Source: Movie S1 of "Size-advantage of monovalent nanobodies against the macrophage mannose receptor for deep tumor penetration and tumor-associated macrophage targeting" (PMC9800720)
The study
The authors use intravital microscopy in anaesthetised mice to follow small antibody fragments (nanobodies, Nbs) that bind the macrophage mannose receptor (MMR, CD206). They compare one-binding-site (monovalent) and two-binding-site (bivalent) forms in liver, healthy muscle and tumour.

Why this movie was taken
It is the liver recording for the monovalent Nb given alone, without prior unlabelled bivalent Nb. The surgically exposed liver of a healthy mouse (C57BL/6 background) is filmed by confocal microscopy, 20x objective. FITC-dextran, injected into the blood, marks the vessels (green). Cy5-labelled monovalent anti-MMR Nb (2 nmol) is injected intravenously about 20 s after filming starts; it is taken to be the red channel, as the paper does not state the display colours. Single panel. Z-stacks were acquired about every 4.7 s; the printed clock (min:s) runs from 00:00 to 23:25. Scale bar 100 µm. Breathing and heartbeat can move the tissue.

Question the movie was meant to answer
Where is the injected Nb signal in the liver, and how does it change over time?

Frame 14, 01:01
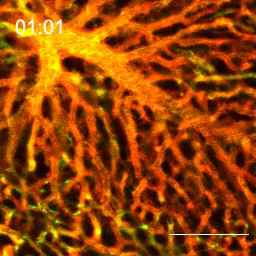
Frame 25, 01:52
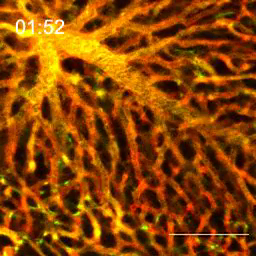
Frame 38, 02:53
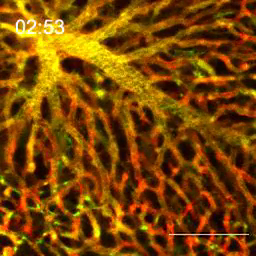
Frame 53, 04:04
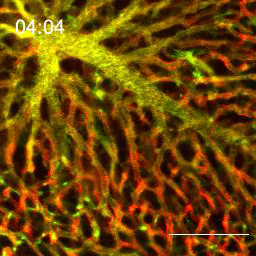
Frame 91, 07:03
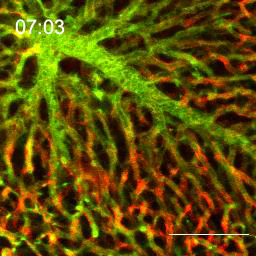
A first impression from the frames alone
A dextran flash with less Nb than the circulating blood of the same moment. Seen: around 03:59-04:04 a short branched structure turns strongly dextran-bright, then largely fades, leaving a small dextran-rich star in place that is still visible late in the movie. The notes suggest a channel gaining plasma or drifting into focus. However, trunk plasma is then a nearly even Nb/dextran mix, while the flash is almost purely dextran. Fresh plasma should have brought Nb with it. Inference: this is either dextran held by a branched cell, perhaps a Kupffer cell moving or drifting into focus, or release of a plasma pocket trapped before the Nb arrived. Focal drift alone explains the brightening but not the composition.

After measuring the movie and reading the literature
A stalled liver capillary clears its trapped plasma
In one tiny liver vessel, a brief green flash looks like a slow pocket of plasma being pushed along toward a larger vein branch; it carries antibody fragment too, and the star-shaped dextran spot beside it was there from the start.

What cannot be tested comes first: there are no z-planes, no cell label and no raw data, so neither a blood-cell plug nor a Kupffer cell can be proved. The event was traced in one vessel.

The flash near 04:00 is real but is two things side by side. The first is fluid moving in a tube. At frames 36-46 a short diagonal sinusoid holds a nearly still dextran-bright patch while a dark gap creeps along its feeder. From frame 47 the patch shifts up and left, the segment behind dims, and at 53-56 a dim exit toward a trunk branch lights up. Field shift is at most 0.2 px. The simplest reading is a slow or stalled sinusoid regaining flow and pushing out cell-poor plasma. Blood cells as the blockage are inferred. Against a sealed, then permanently opened vessel: its dextran already changed at frames 20-25, and the exit is dim again by frame 190.

The second thing is the star. It is bright in frame 1, before nanobody, and stays in place. It brightens mildly 2-3 frames after the bulb, with or without red depending on baseline. Figure 1D shows branched F4/80+ cells beside sinusoids, so a dextran-bearing Kupffer cell fits, untested.

The claim turned on composition. The added signal is not nearly pure dextran: its nanobody-to-dextran display ratio is 0.57 against 1.01 in the trunk, and 0.52 against 1.02 without clipped pixels. That deficit is not special: 61 of 64 events in this movie fall below the trunk, 15 of 64 as low as this or lower. The trunk may include static nanobody signal that before/after subtraction removes. However, dark gaps in the feeder gave 1.02-1.10 by subtraction, so a real local deficit remains possible. The segment received nanobody late (97/72 green/red at frame 9, 113/174 at frame 25), so 'trapped before the nanobody arrived' is only partly right.

Repetition is limited. Brightenings that move number 9 of 64 here, 0 of 23 in S2 and 6 of 53 in S3; most are stationary and were not traced to vessels.

The paper's passages read do not discuss this, and Figure 2 shows only three times and averages. Transient clogging of sinusoids is already stated in print (PMC7351228), and capillary stalls are well studied in brain (PMC10495839). What is left is a two-tracer view of one sinusoid apparently clearing: a small case of a known kind.

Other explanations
1) Local focus or pressure change bringing another vessel into the summed stack (about 15%). For: z is lost; 55 of 64 similar events do not move; the exit later dims again. Against: directional front, loss behind, no field shift.
2) A moving or in-drifting Kupffer cell is the flash (about 10%). For: star-like deposit beside it; F4/80+ cells are branched. Against: flash follows a tube, adds red as well as green, and the star is fixed.
3) Pure pre-Nb plasma (about 3%). Against: diagonal red already 174 at frame 25; added R/G 0.4-0.65.
4) Codec, clipping or colour-subsampling artefact makes the whole event (<2%). Against: 9 frames, 400 voxels, smooth displacement; unclipped pixels give 0.52. Compression may still bias the ratio.
5) Star only: dextran uptake by a cell against spill or blur from the passing plasma. Cannot tell; baseline-sensitive.

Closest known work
Nearest: PMC7351228 (opened at passages), a sinusoid network model that states red cells can transiently clog sinusoids, citing earlier work. Same: transient stop and release in single sinusoids. Differs: modelling, no tracer record.
PMC10495839 (opened at passages): brief capillary stalls in brain with plasma dextran. Same kind of event; other organ, no second plasma tracer binding the wall.
PMC2410252 (opened at passages): mouse liver in vivo microscopy counting flowing sinusoids and phagocytic Kupffer cells; no plug composition.
PMC3932198 (opened at passages): counts perfused sinusoids in mouse liver; no reopening event.
PMC7527534 (opened at passages): review; sinusoid flow is routinely monitored with labelled dextran.
Left as new: only a two-tracer record of one sinusoid apparently clearing. Older work on intermittent sinusoid flow is recalled from memory, not opened.

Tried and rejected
Field drift: at most 0.2 px. Pure-dextran flash: rejected. Clipping as the cause of the low ratio: rejected, 0.52 against 1.02 in unclipped pixels. Star as the moving flash: rejected. Unusual composition: rejected, 15 of 64 as low or lower. General claim that detector events are moving plugs: rejected, 9 of 64, 0 of 23, 6 of 53. Permanent reopening: rejected, exit dims by frame 190. Broad star-box mean: uninformative, mixes tube and star. Passing dark gaps, a check on subtraction, gave 1.02-1.10 in the feeder (near trunk) but 0.68 near the exit, so local ratios vary; the feeder value, close to trunk, counts against a purely methodological deficit.

